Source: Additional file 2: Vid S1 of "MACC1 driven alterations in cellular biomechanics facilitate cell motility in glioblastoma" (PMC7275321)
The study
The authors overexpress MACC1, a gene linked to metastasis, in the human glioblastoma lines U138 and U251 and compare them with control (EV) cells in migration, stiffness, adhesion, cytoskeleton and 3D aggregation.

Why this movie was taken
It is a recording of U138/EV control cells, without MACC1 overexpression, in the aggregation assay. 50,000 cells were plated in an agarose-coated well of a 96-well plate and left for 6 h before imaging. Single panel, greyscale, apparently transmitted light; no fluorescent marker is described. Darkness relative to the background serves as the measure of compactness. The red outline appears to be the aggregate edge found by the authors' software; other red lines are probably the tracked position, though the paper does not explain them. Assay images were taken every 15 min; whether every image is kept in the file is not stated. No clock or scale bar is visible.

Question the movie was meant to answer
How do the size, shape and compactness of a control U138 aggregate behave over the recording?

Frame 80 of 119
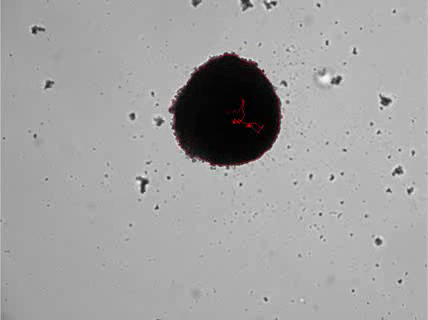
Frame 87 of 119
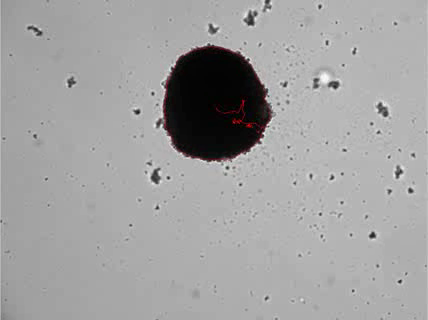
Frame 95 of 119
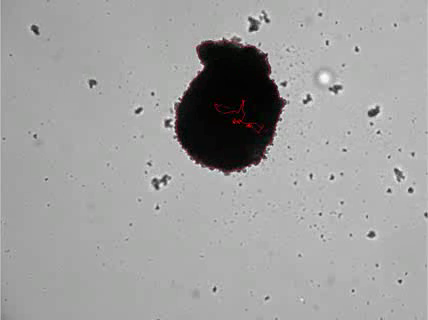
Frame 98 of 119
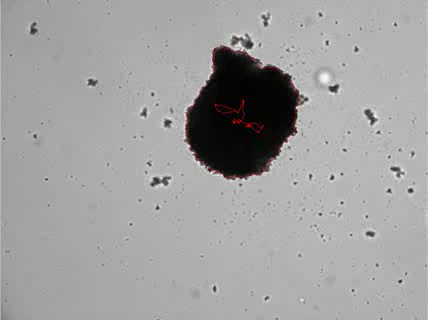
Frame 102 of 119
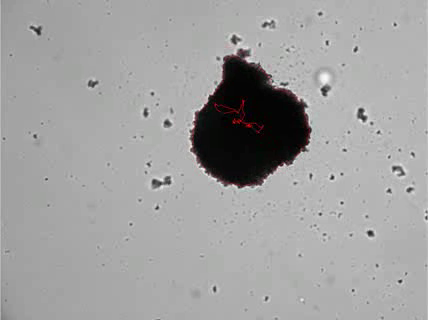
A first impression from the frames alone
A large dense lobe comes out from behind a mature aggregate with no free mass seen approaching. Seen: at frame 88 the upper flank is convex, and no cluster of comparable size lies free nearby. By frame 92 a dark lobe with a sharp cleft protrudes from it, and by 95 its junction is much broader. Shortly before this the body made its long one-way turn. Inference: the mass may be a folded or cupped sheet whose flap swings out, or a second spheroid held above or below the body. A folded pancake would change how compaction of the initial disc is understood, because part of it would be buckling rather than tighter packing. Rapid drift in from outside the field between images is unlikely but not excluded.

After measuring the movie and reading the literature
Tumour cell ball pushes out a dense lobe
In one glioblastoma aggregate (1 of 5 on film), a dense, coherent lobe came out of the edge within about four images after the outline had turned about half a circle; the authors show this movie as an aggregate "bursting", and the images cannot tell a burst from a tucked-under flap swinging out.

First, what is missing: no death stain or depth imaging exists for this movie, so the origin of the lobe is untested. The event was seen once, in 1 of 5 filmed aggregates and 1 of 2 U138 aggregates.

Control U138 cells on agarose pull together from a ragged disc into a nearly opaque body. The outline area is smallest near frame 73 and then rises about 5% by frame 88. From frame 76 to 88 the outline turns about 200 degrees (176 by rim brightness). A rim sector that had been dark since about frame 60 moves with it from the lower side to the top. Darkness maps before and after correlate at 0.81 once the outline rotation is removed and at -0.44 if it is not. The fit is loose: 10% of arbitrary shifts do as well, and the darkest point slips about 50 degrees.

At frame 89 a lobe tip appears on the flank of that sector. It grows to about 1,000 px, 10% of the body, by frame 92, in shrinking steps and with a sharp cleft. Later it moves round with the body and its junction widens. No free clump above 119 px was seen in frames 74-94, and stage, focus and field margins were steady. The observation stands, and arrival from outside is unlikely.

The first reader's hidden flap or second mass remains possible. Tip-first emergence, and creases or flanges in sibling aggregates, are for it. Against it, the dark sector did not lighten when the lobe left, the sector cannot be traced to the crescent in frame 1, and no overlap is visible.

The paper already answers: U138 measurements stopped at 32 h "because of bursting of aggregates, emitting necrotic material", citing this movie. Abrupt onset and the prior area rise fit. The coherent, lasting lobe and steady speck count fit less well, and U251/EV also gains area slowly without a lobe. The small fall in core area, 0.9-2.8%, decides nothing.

No late lobe appears in the other four aggregates. For the three U251 ones this rests on late solidity and inspection, because early segmentation fails. The aggregation figures plot no lobe or burst count.

I rate rupture or extrusion 50% and a flap or hidden mass 35%. The event is in the source paper; what is left is a co-moving dark sector in one aggregate and an untested fold reading. Viability dye with light-sheet imaging at 20-30 h would decide.

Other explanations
1. Folded flap or second mass hidden under or over the body, swinging out (about 35%). For: no source outside; tip-first emergence with shrinking gains; a dark sector present for at least 20 frames moves with the outline towards the side where the lobe appears; creases and flanges in sibling aggregates. Against: overlap is not seen, since the core is nearly black and blocky; the sector does not lighten when the lobe leaves (top rim 5.0 at frame 88, 5.1 at 92, 5.8 at 94); the sector slips about 50 degrees in the body frame and the lobe roots on its flank; no link to the dark crescent of frame 1 (correlation 0.23 or less); the other U138 aggregate does nothing similar. Its missing test is depth imaging.
2. Body tilting or rolling so that an existing bump comes into profile (about 9%). For: translation, turn, translucent edge at frames 83-91. Against: deep overhanging cleft, lobe brighter than body. Overlaps with rival 1.
3. Free clump entering from outside between images (about 5%). For: 15 min gaps. Against: it must cross a clear strip in one interval, lie partly hidden, then come out gradually. Linked clumps move 1.2 px per frame (median) and 7 px (90th percentile) in frames 70-100; larger link distances (120-173 px) look like mismatches, but that was not checked one by one.
4. Stage, focus or splice artefact (about 1%): a check against.

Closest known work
PMC7275321 (opened, source): same movie and event, called bursting with necrotic material. Left as new: only the dark sector moving with the outline before the lobe, in one aggregate, and the untested fold reading.
PMC5931581 (opened by search terms): detached HCT-116 sheets curl at the edges and fold into spheroids; thick ones stay flat. Same idea of folding; differs in dispase-released, shaken sheets and no re-emerging flap.
PMC10419262 (opened by search terms): satellite spheroids drift to and fuse with a parent on agarose; there they are added on purpose and visible beforehand.
PMC6023212 and PMC7787963 (opened by search terms): aggregation time-lapse; no passage on folds or lobes came up.
PMC6018151 (abstract only): contracting actomyosin sheets buckle; not cells.

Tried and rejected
Drift, focus and field-edge entry: not supported. Core deflation as a discriminator: depends on opening size. Speck count for debris: no rise, but low resolution and no positive control. Dark sector traced back to the frame-1 crescent: correlation 0.23 or less. Direct view of a hidden edge by raising gain: too dark. First scan of the other movies gave no output, redone. The turn as a trigger: by eye the outline of the typical U138 aggregate also appears to turn (frames 68-80, a check, not measured) with no comparable lobe. No tool calls remained for further tests.

